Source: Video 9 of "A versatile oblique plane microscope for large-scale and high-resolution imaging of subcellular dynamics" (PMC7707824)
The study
The authors build a single-objective light-sheet microscope (oblique plane microscope) with a glass-tipped third objective, and test it on many kinds of living and fixed samples.

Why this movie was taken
It is one of the tests of fast volumetric imaging. Live MV3 human melanoma cells express genetically encoded multimeric nanoparticles (GEMs): self-assembling 40 nm particles made of fluorescent protein (T-Sapphire), which sit in the cytosol and serve as inert tracers of its mechanical properties. No treatment is described. Signal is shown in inverted grey (dark = bright fluorescence). The three panels are orthogonal maximum intensity projections of the same volume: a large main view, with side views to the right and below. Particles were detected and tracked in 3D with u-Track 3D software; blue lines overlaid on later frames appear to be the tracks. The meaning of the small orange marks is not stated. 100 volumes, 0.073 s apart (13.7 Hz), about 7.2 s in total; clock in msec. Scale bar 10 µm.

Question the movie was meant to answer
Can individual tracer particles be followed in 3D at this imaging rate, and how do they move in different parts of the cells?

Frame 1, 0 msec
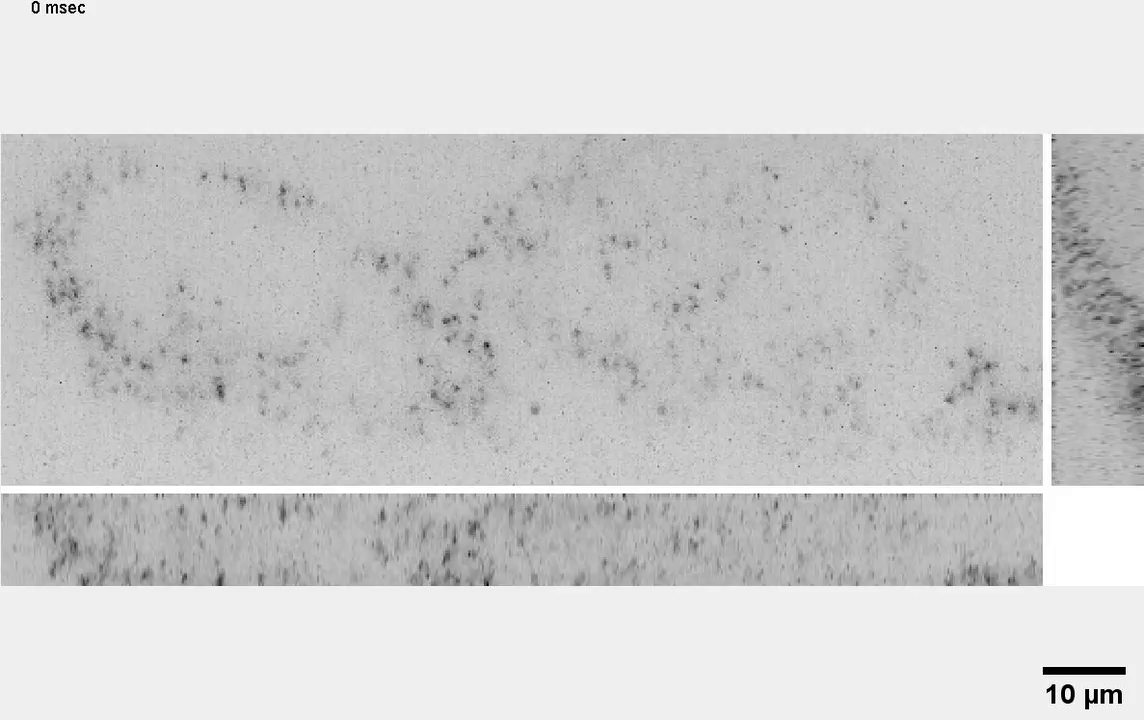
These are living MV3 melanoma cells whose cytosol carries GEMs, 40 nm particles that self-assemble from a T-Sapphire fusion protein. GEMs are inert, so they have no motor or known binding partner to direct them. Thermal and metabolically driven agitation jostles them through a cytosol packed with ribosomes, cytoskeletal filaments and organelle membranes. In other cells, particles of this size, comparable to large protein assemblies, diffuse more slowly where crowding or the filament mesh is tighter, so each path reports local mechanics. Tracking in depth matters because a particle can leave a thin focal plane within a few tens of milliseconds.

At this first time point the GEMs are unevenly distributed. They form a curved band around a nearly empty oval in the cell at the left, cluster densely beside it, and are sparser in the neighbouring cytoplasm. GEMs are too large to drift through nuclear pores, whose barrier holds back inert particles above about 5 nm (PMC3814595), so a nucleus could keep such a space clear. The oval is about 35 µm long and 13 µm wide, however, while nuclei of another melanoma line in the same study are nearer 19 µm long. It may therefore be more than a nucleus, or a gap between cells, and no nuclear or membrane marker decides. The side views show GEMs throughout the imaged depth; each spot's size reflects optical blur, and darker clumps may be several overlapping particles. One instant cannot reveal mobility, and no tracks are drawn yet.

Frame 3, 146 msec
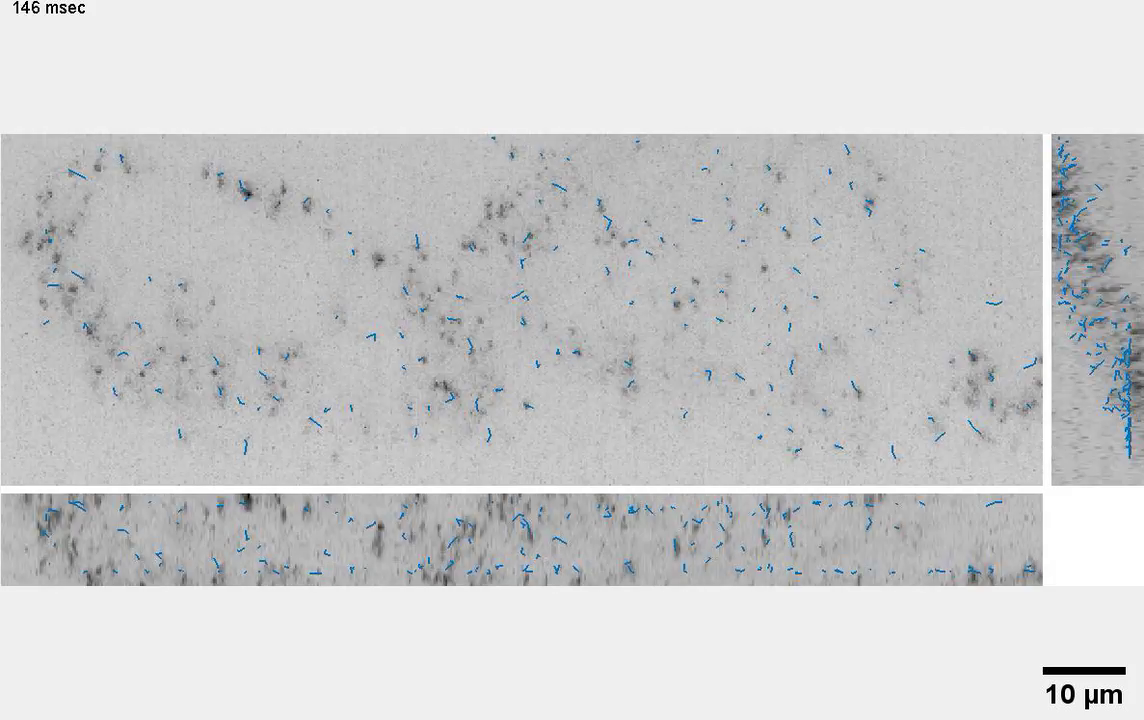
The GEMs are rearranging within a cytosol that stays put, as expected for Brownian motion. Over 146 msec the band around the empty oval and the cluster beside it keep their outlines, while the spots within them change pattern. The first tracks are short, often kinked and point in many directions without a shared drift, arguing against bulk cytoplasmic flow. Many span several tenths of a micrometre, the longest more than 1 µm. A typical motor moving at about 1 µm/s would cover only about 0.15 µm, so agitation is the likelier cause, although the longest links could be mismatches between particles.

Almost no tracks enter the oval's interior, which fits nuclear exclusion. Tracks are relatively sparse in the densest clumps, probably because overlapping particles are hard to link; that is not evidence of immobility. Many tracks line up along the volume's bottom face, perhaps confined near the substrate, but truncation at the volume boundary could also flatten them. Two steps cannot distinguish free from hindered diffusion.

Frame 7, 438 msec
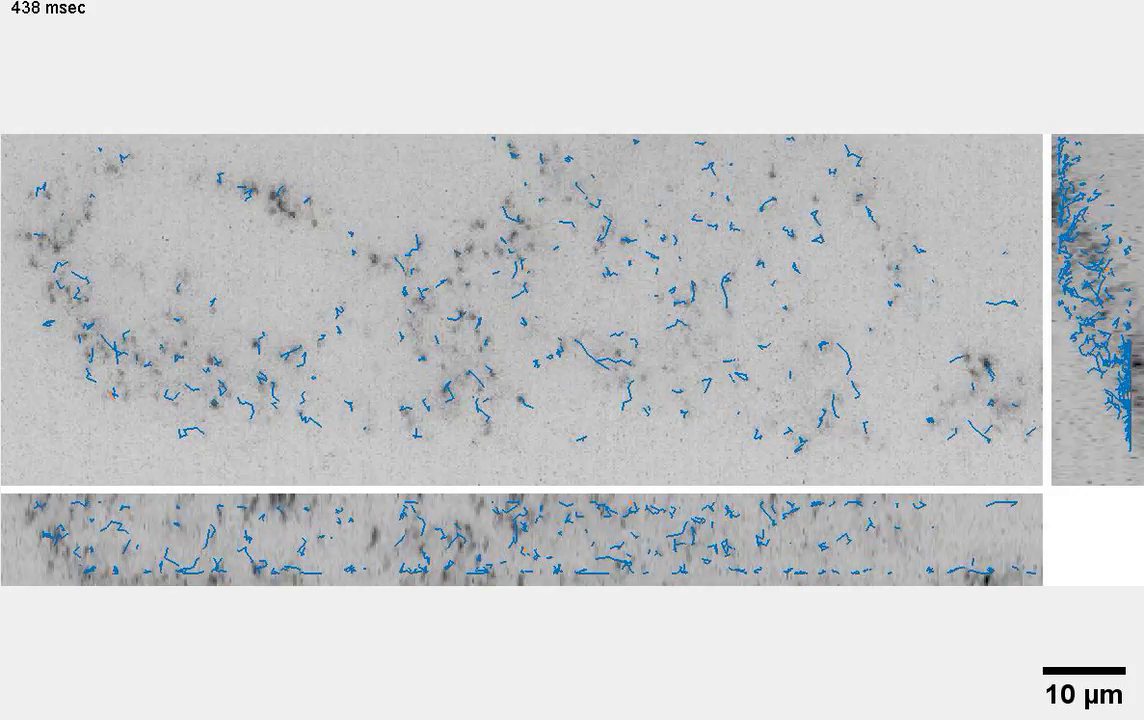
The GEMs are exploring the cytosol by random, three-dimensional wandering, and longer tracks now show differences between particles. Many paths double back into sub-micrometre tangles, while others extend for one to several micrometres, sometimes close together. There is still no shared drift, and the band around the empty oval keeps its outline, so local motion reshuffles particles without carrying the cytosol along. Compact paths probably reflect crowding or temporary caging by filaments and membranes, but in tracks this short chance alone can produce both shapes. GEMs in other mammalian cells typically diffuse about a micrometre in this time, so the longest paths may include mislinks or tracks overlapping in projection.

The oval's interior remains almost free of tracks. The tracked layer crosses the volume obliquely, and tracks lie flat along both its faces. This weakens my earlier suggestion of confinement near the substrate; truncation at the volume boundaries is likelier.

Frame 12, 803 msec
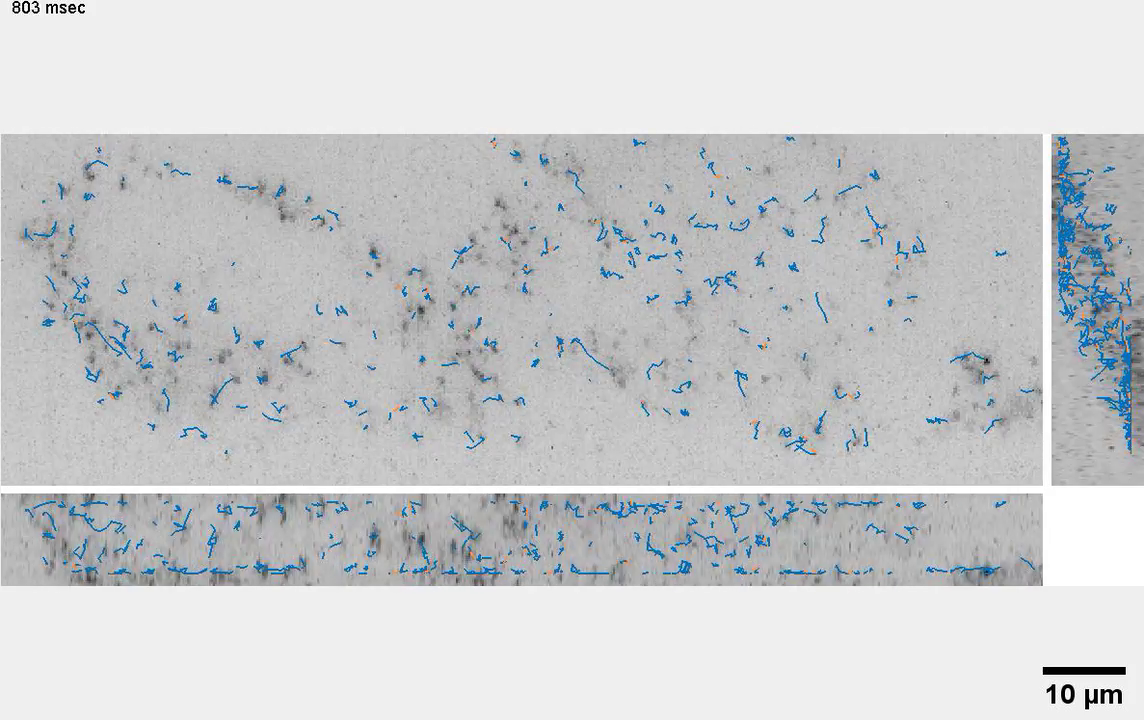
The GEMs keep wandering locally, and longer observation shows no directed travel. Several tracks seen at 438 msec persist with little net extension, including a zigzag below the empty oval and a several-micrometre path between the two main particle-rich regions. Sustained transport should have lengthened that path over another 365 msec. Its early length therefore more likely reflects an unusually large excursion or a mislink.

The dense clump along the oval's upper rim loosens and spreads along the band without entering the oval, as expected if thermal motion mixes particles within cytosol bounded by a nucleus. Some tracks there and at the lower-left edge run roughly parallel to the rim. The nuclear surface may be restricting motion across it, but the band's narrow shape could bias the orientation too.

Many other tracks have been replaced. Particles may have left the volume or been lost among neighbours, so a track's end does not mean a particle stopped.

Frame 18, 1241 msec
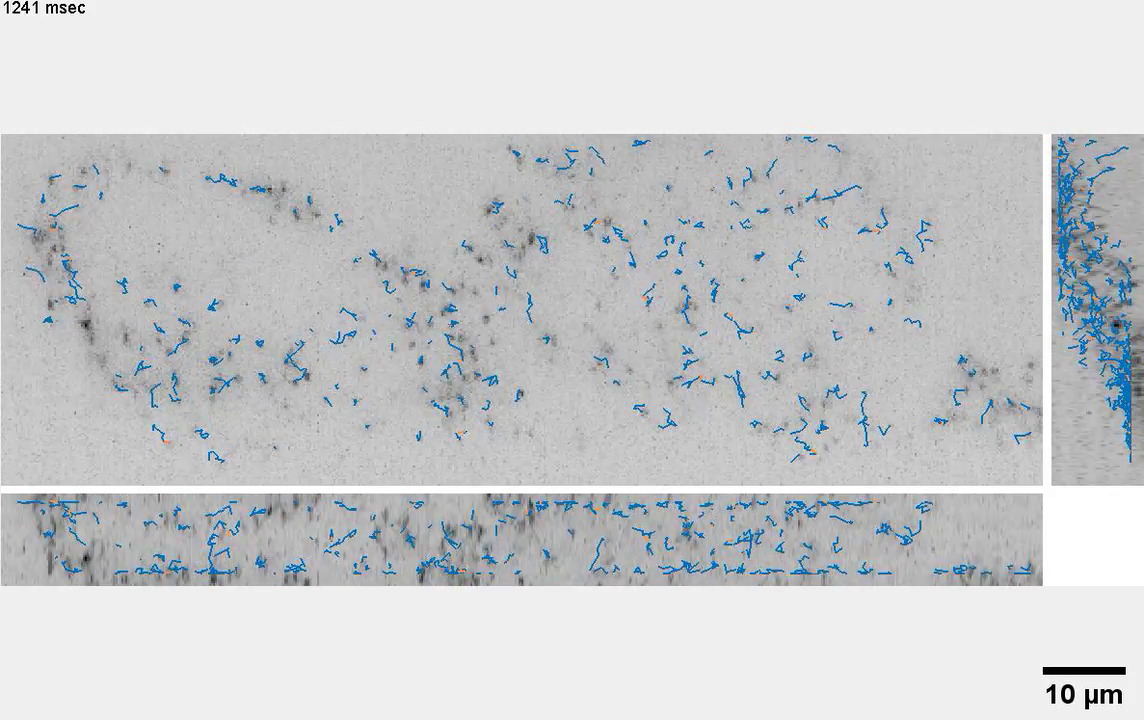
The GEMs in the cluster between the two cell regions are mixing locally by thermal motion. Its dark clumps break up into more separate spots and more short, kinked tracks run through it, while the cluster as a whole stays in place. This supports my reading that few tracks there reflected overlapping particles rather than immobile ones. Tracks still point in all directions, and the oval's interior stays almost empty, so whatever bounds it, perhaps the nuclear envelope, holds.

Below and to the right of the cluster, one path looks compact from above but spans several micrometres in depth in the lower side view. A two-dimensional record would miss most of that movement, although depth positions are usually less precise and a mislink is possible.

The several-micrometre path between the main regions shortened, then disappeared. The overlay may show only recent positions or may have superimposed two tracks, so its earlier lack of extension was weaker evidence against transport than I suggested.

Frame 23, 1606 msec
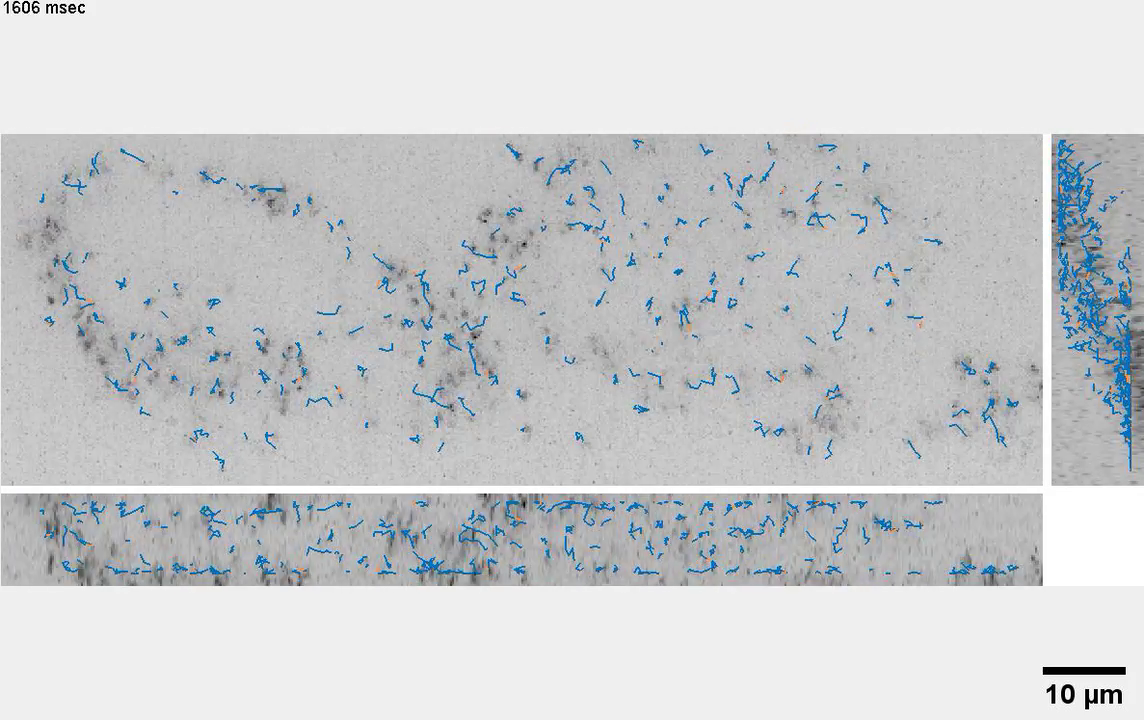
The GEMs keep mixing within the same cytosolic bounds, and no common direction of travel emerges. Several compact tangles below the empty oval remain in nearly the same places across this 365 msec. Local crowding or caging could hold those particles, but unhindered diffusion would often carry a GEM less than a micrometre in this time, so confinement is not established.

Other particles trace longer paths. In the cluster between the cell regions, tracks several micrometres long appear beside short kinked ones, pointing different ways, which argues against a local stream. On the oval's upper rim, a nearly straight track forms and then stays about the same length, so it does not show sustained transport.

At the oval's outer left edge, GEMs remain dense while their tracks largely vanish, direct support for linking failure rather than particle loss. The deep path I highlighted earlier has also gone, leaving it unconfirmed as one particle's movement.

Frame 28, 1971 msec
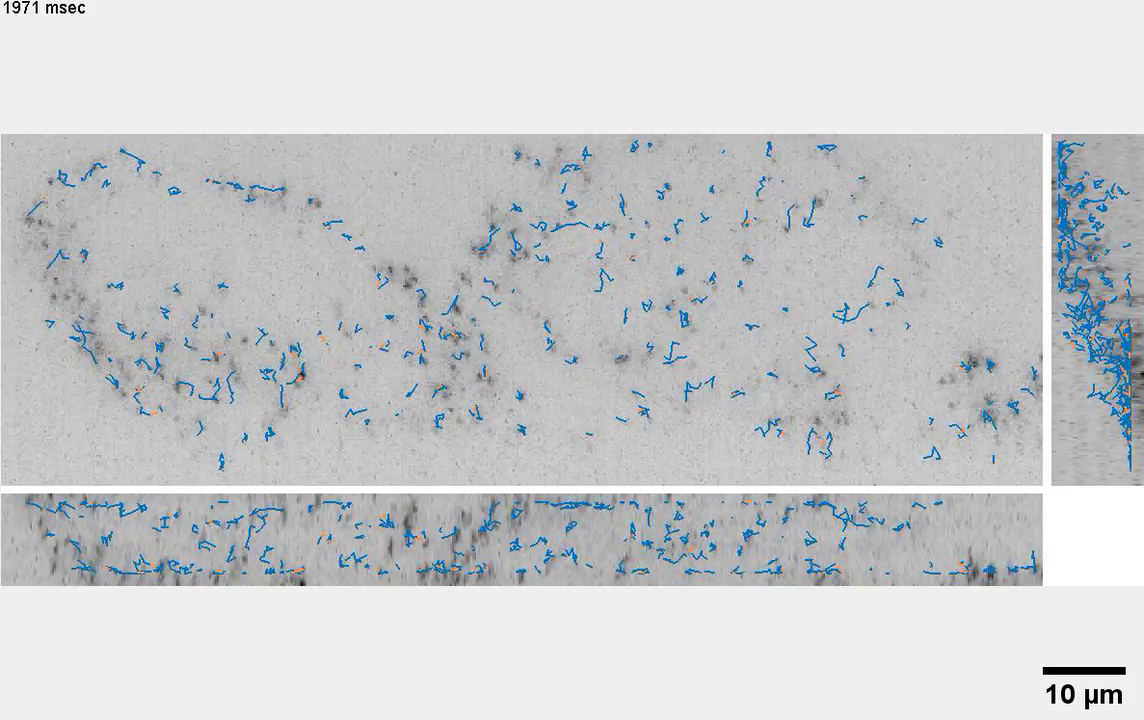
The GEMs keep mixing without a shared direction of travel, but the cytosolic layout is no longer quite stable. At the lower edge of the right-hand cell, where few particles were seen at the start, a new GEM-rich patch has begun to form, and the side view places it at the lower limit of the imaged depth. GEM-bearing cytosol may be entering the imaged volume from just beyond that limit, by diffusion, slow flow or a bulge of the cell; the frames do not tell which. The separate patch at the far right, at the same depth, does not brighten in parallel, which argues against a simple shift of the whole sample.

In the cluster between the two cell regions, the several-micrometre tracks seen at 1606 msec disappear one after another while particles remain there and shorter tracks take over. Those long paths were therefore brief episodes or mislinks, not a maintained stream.

Along the oval's upper rim, the dark clump disperses and short tracks line up, probably separate tracks laid end to end. The alignment fits a surface limiting motion across the rim, though the thin band could also cause it. Tracks reappear among the GEMs at the oval's outer left edge, strengthening the case for an earlier linking failure. A compact tangle well below the oval stays in place, so that particle may be caged.

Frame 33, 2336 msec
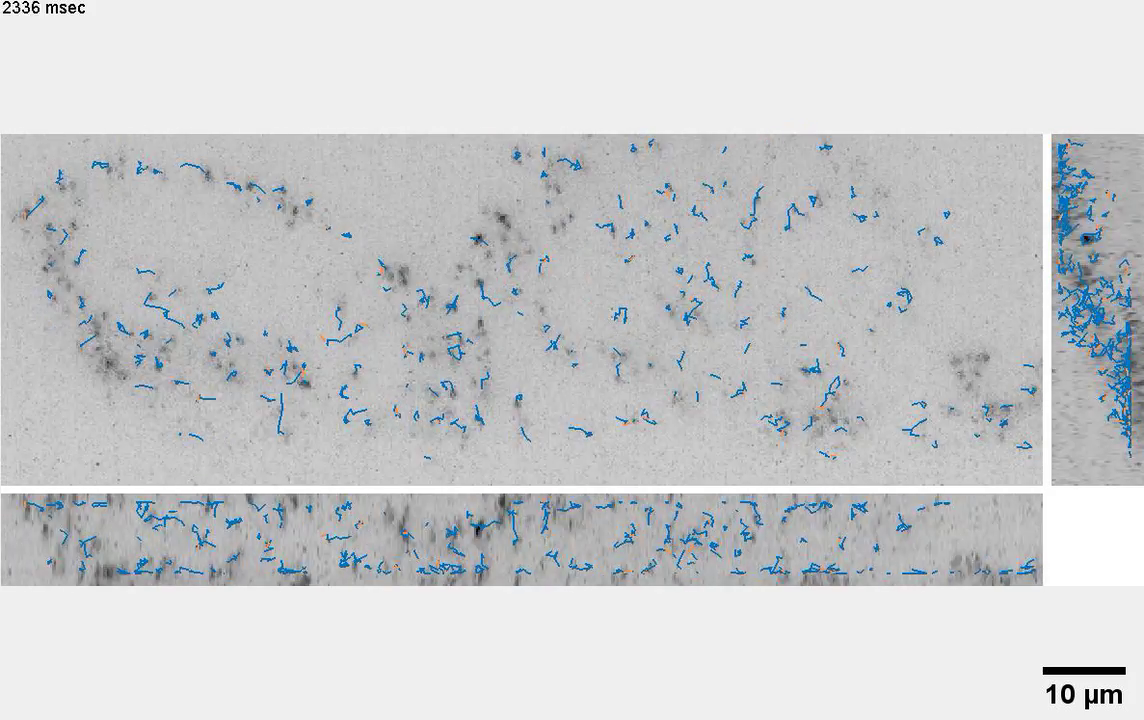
The GEMs keep wandering locally while the new patch at the lower edge of the right-hand cell goes on filling, so particles are still arriving in that part of the imaged cytosol. The compact tangle well below the oval, which I suggested might mark a caged particle, ends early on. Its particle may have moved off, left the volume or been lost to linking, so neither confinement nor escape is shown there.

Nearby, a straight path beneath the oval grows step by step, from about 2.7 µm to about 5 µm by 2190 msec, with a faint spot just ahead of its tip, and then hooks back. That growth is too fast for a typical motor, and steady transport would have continued, so an unusually long excursion is likely; some mislinking is possible. Another path, projecting onto the oval's lower margin, lengthens over a few volumes; its particle is probably in cytosol bordering or overlying whatever fills the oval, since projection hides that difference.

The row along the upper rim breaks into short pieces, supporting separate particles. At the oval's lower-left edge, GEMs gather into a denser patch while tracks thin out, again suggesting crowded particles are hard to link rather than immobile.

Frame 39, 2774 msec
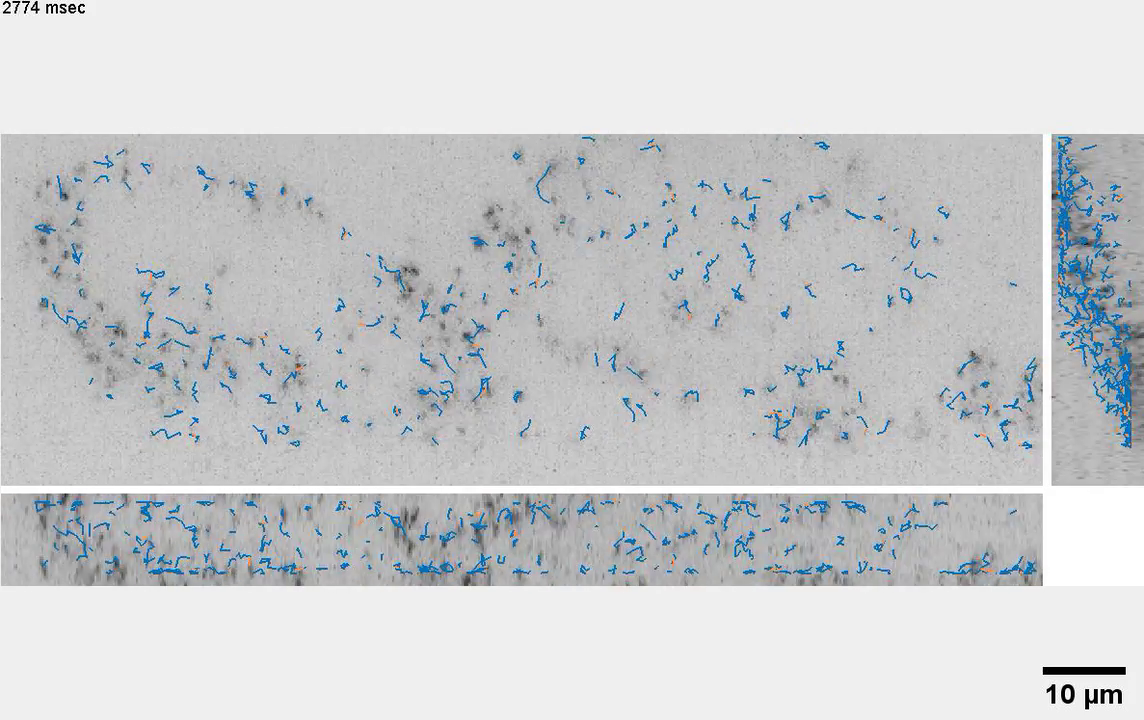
The GEMs keep diffusing locally without joining a common stream, and the long excursions again prove short-lived. At the upper left edge of the cluster between the two cell regions, a nearly straight path appears, reaches about 5 µm within a few volumes, and is gone by 2701 msec. It grew fast among dense neighbours and then vanished whole, so a mislink is likely. The straight path below the oval ends differently: its tip curls into a small loop while its older part fades from behind, as if one particle made a long excursion and then resumed wandering, with the overlay keeping only recent positions.

In the GEM-rich patch at the far right, particles were already dense when few tracks crossed its upper part. Short tracks now run through it in several directions, so its particles are probably mobile too. The newer patch at the right-hand cell's lower edge grows a little denser. The path projecting onto the oval's lower margin breaks into shorter pieces, leaving no sign of sustained travel there. The oval's upper interior stays clear, consistent with nuclear exclusion.

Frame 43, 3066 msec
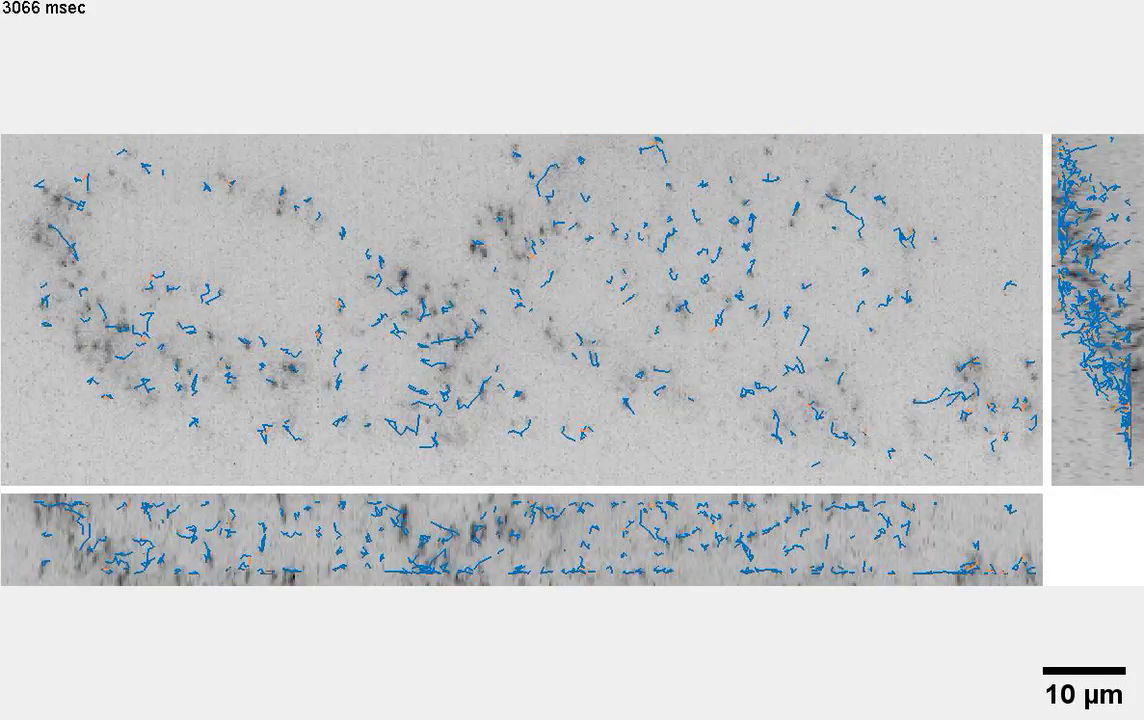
Most GEMs keep mixing locally, but a few now stand out as nearly stationary. In the upper part of the right-hand cell, one spot has been seen in most volumes since about 500 msec within roughly 0.2 µm of the same place. At the step lengths typical of the tracks here, free wandering over 2.5 s should have carried a particle more than a micrometre, so this one is probably tethered, caged or a large aggregate; a fixed fluorescent body is also possible. In fission yeast, individual GEMs likewise differ in mobility by up to 400-fold (PMC10027447). Several other compact tracks in this sparser cell persist for nearly 300 msec with little net displacement, too short a time to show confinement.

At the upper left edge of the cluster between the two cell regions, particles gather into one very dark spot from 2920 msec that is still there at 3066 msec. It may be several GEMs crowded together or a bright aggregate.

The most extended paths are less secure. At the lower edge of the cluster, a zigzag gains a leg of more than 2 µm in about one volume, then barely changes; a 40 nm particle would rarely diffuse that far in 73 msec, so a mislink is likely. A path at the edge of the far-right patch also grows quickly and then stalls along the volume's lower boundary.

